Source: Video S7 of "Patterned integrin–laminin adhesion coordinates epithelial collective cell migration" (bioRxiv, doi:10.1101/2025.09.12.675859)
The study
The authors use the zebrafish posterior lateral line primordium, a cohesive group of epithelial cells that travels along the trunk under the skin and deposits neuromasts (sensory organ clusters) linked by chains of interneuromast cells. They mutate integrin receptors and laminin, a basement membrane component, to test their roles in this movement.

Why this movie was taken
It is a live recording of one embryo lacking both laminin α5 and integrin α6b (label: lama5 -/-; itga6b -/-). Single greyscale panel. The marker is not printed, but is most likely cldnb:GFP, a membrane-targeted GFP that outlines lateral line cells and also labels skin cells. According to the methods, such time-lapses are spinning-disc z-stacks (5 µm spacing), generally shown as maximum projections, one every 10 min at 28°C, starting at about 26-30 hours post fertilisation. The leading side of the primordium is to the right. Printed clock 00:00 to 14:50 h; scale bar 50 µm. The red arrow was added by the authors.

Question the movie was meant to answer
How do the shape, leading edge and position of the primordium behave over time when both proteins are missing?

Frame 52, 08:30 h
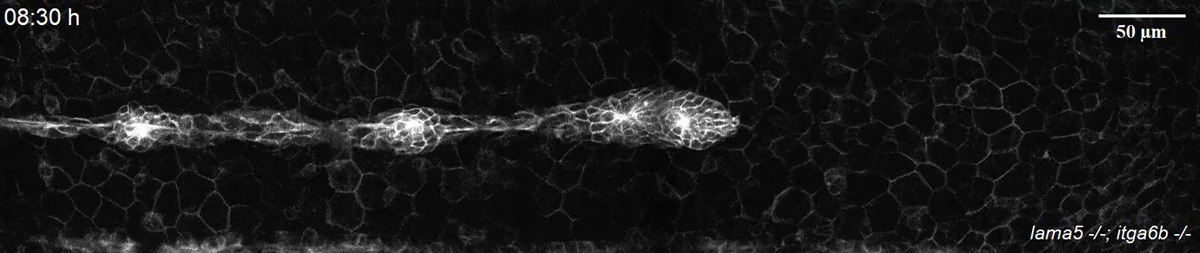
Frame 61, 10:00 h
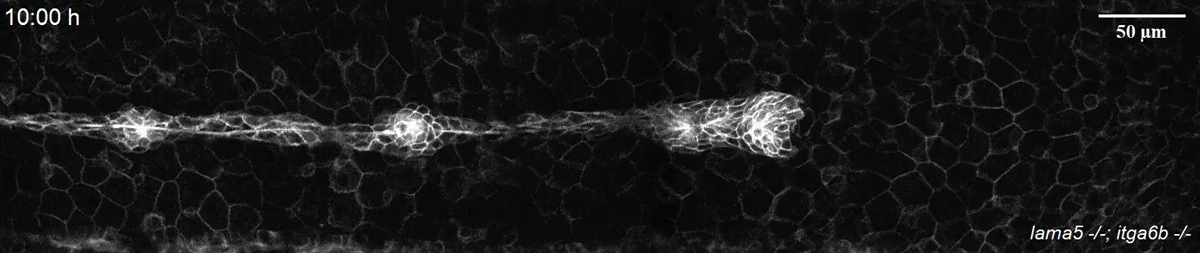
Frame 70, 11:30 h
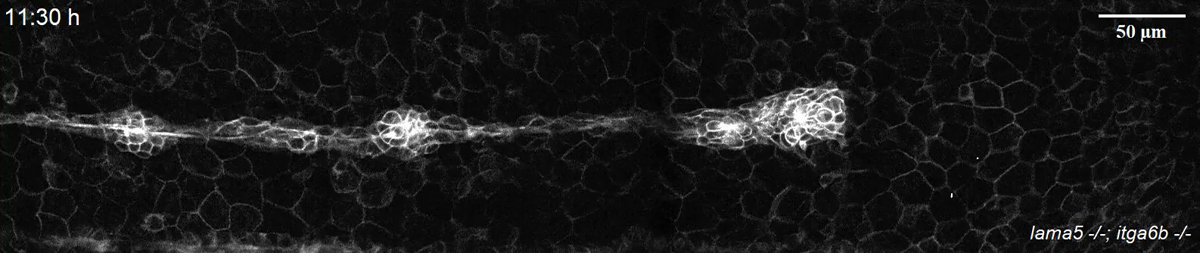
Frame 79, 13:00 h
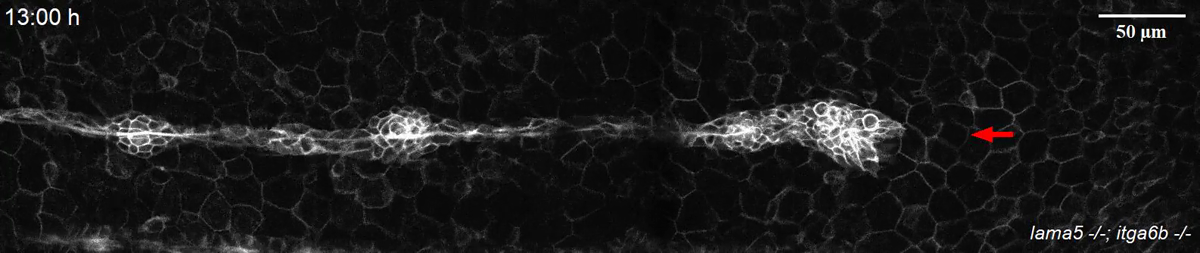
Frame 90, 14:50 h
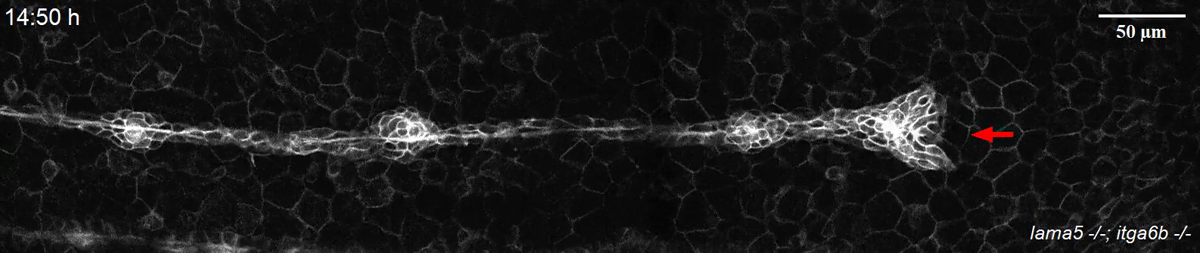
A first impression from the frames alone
Leading cells split into two diverging, still-connected prongs spanning more than the original head width. Seen: the edge divides around a notch at about 12:20, fills in at about 13:10-13:20, reopens by 13:40 and ends as a fishtail nearly 50 µm across, wider than the earlier head of about 38-40 µm. Cells in both prongs are elongated and seem to radiate from one rosette centre. Inference: the flanks actively spread sideways as well as the middle lagging, so the defect may be in holding a common heading while protrusion and cell-cell cohesion persist. Loss of laminin-integrin grip could let each flank pull independently. A split chemokine path or an obstacle could look the same. The single closure suggests competition between two fronts rather than irreversible tearing.

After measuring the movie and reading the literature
Migrating tissue's front forks, refills, then forks again
In one fish embryo lacking a basement membrane protein and an integrin receptor, the front of a migrating cell group notched into two connected prongs, filled the gap and notched again as it slowed, an event the authors already report as "leading edge splitting".

The lateral line primordium normally travels under the skin with a tapered leading region. In this embryo, lacking laminin α5 and integrin α6b, the head is blunt and its front divides late in the recording. Cause and mechanism are untested: force, actin, basement membrane and chemokine are not imaged.

The observation holds. Notch depth never exceeded 5.8 µm in frames 1-50 at any of six settings, reached 7-9 µm at frames 76-77, closed at most settings at 80-81 and returned to mostly 9-16 µm at 83-88. Head width ended at about 50 µm, beyond its early maximum of 41-46. Skin drift was under 0.5 µm.

Three details modify the reader's account. Shallow notches and flaring appear at about frames 58-68. The final spreading is lopsided: 11.5 µm/h for the upper flank, 1.4 for the lower, so 'both flanks diverge actively' is only partly supported. And the notch bottom advances at about 14 µm/h rather than stalling.

I tested two ideas further. First, is the front squeezed from behind? The rosette-to-tip distance grew over frames 55-90, and its late fall is not distinguishable from zero, so compression is not supported. Second, does tissue fill the notch? The pockets at 61-62 and 76-79 filled completely, that at frame 68 did not within nine frames, and those of 85-88 filled only in the last frame. With a notch that travels forward, this disfavours one fixed obstacle without excluding it. I favour, at about 40%, an unstable blunt front with weak grip; a patchy basement membrane is nearly as plausible.

Across nine other embryos in S1 and S5, none showed a deep, sustained fork. One, lama5-/-;itga6b+/-, forked briefly (2-3 of 83 frames). The other scored double mutant, equally slow, gave 0 of 83. Both siblings gave 0. Against specificity, the S1 itga3b;itga6b and itga3b rows were flagged in up to 9 and 4 of 88 frames. One embryo per genotype supports no frequency or genotype claim.

The source paper reports the event: the leading edge 'appeared to split, as if bypassing an obstacle', and the movie is titled 'Leading edge splitting'; Figure S6C shows a concave front. Figures 7, S5 and 6 show no fork. The journal version repeats the sentence. Left as new is only the open-refill-reopen timing in one embryo, a modest refinement of a reported event.

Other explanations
1. Patchy substrate (about 30%). FOR: the study shows basement membrane holes in lama5 mutants; the deeper notches lie at a similar level (y about 77-87 µm). AGAINST: the pocket at 76-79 was fully covered within 10-40 min, so any hole must be bridgeable. Basement membrane is not labelled in this movie; untested. 

2. Fixed obstacle (about 12%). FOR: authors' phrase 'as if bypassing an obstacle'; pocket at frame 68 (lower flank) was still at most 38% covered nine frames later; pockets of frames 85-88 filled only in the last frame, 90. AGAINST: the 76-79 pocket and that of frame 83 filled (100% by frames 80 and 89), the notch travels forward with the tissue, and no visible cell sits in it. Filling does not exclude an unlabelled obstacle that tissue rides over. 

3. Divided or broad Cxcl12a path, or lost focus on it (about 8%): not imaged; re-merging at frames 80-81 is weak evidence against. 

4. Middle cells out of plane or diving into the tissue, as the journal version's invadopodia-like protrusions suggest (about 6%). FOR: dim membrane in the notch at several frames, 5 µm z-spacing. AGAINST: a projection should keep them if inside the stack. 

5. Ordinary front fluctuation, unrelated to genotype (about 3%): siblings 0 of 83 and 0 of 88, but only two embryos. 

6. Imaging artefact (under 1%): drift under 0.5 µm, no repeated frames, robust to threshold.

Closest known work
Nearest: PMC13286361 (opened, passages), the journal version of the same study. Same event: 'as if attempting to bypass an obstacle' (Fig. S10C, Movie 9). It adds actin shifted to the leading cells and invadopodia-like protrusions through basement membrane holes; I found no fork measurement in the passages read. What is left as new is only the timing: open, refill, reopen, with a notch that moves with the tissue, in one embryo. 
PMC12190344 (opened, passages): slowing leading cells compacts the primordium and fuses rosettes; the splits there are of rosettes, not the front. 
PMC10150694 (opened, passages): single neutrophil-like cells split into competing fronts at an obstacle and retract one; here a tissue, and the gap refills. 
PMC7688310 (opened, passages): skin is needed for primordium lamellipodia; no fork in passages read. 
PMC10482382 and PMC11459259: search abstracts only (curved fronts; incoherent primordium motion in eya1 mutants).

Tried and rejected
Rejected: my first reading that the rosette closes on the tip and shortens the front. It rested on two slopes (17.5 and 14.4 µm/h); the direct distance does not support it. Also dropped: the claim that five notch positions were independently refilled. Those points lay only 3.5 µm ahead of the notch and came from two events, so whole-pocket coverage replaced them, with mixed results. 

The first segmentation lost the head after about frame 50. A notch-to-width ratio flagged many sibling frames because narrow tips with two filopodia score high; it was replaced by depth plus prong separation. Thresholds first differed between movies (55 and 70), so all were rerun at 55, 70 and 90. S5 showed no scale bar in frames viewed; its pixel size was assumed equal to S1's, supported by sibling speeds of 65 and 63 µm/h against the paper's 60. The late S1 sibling was clipped by the lower mask (a check picture), and some S1 rows have tip jumps, so their counts are weak. Prong angle varied 54-153 degrees with tip choice and is not used.

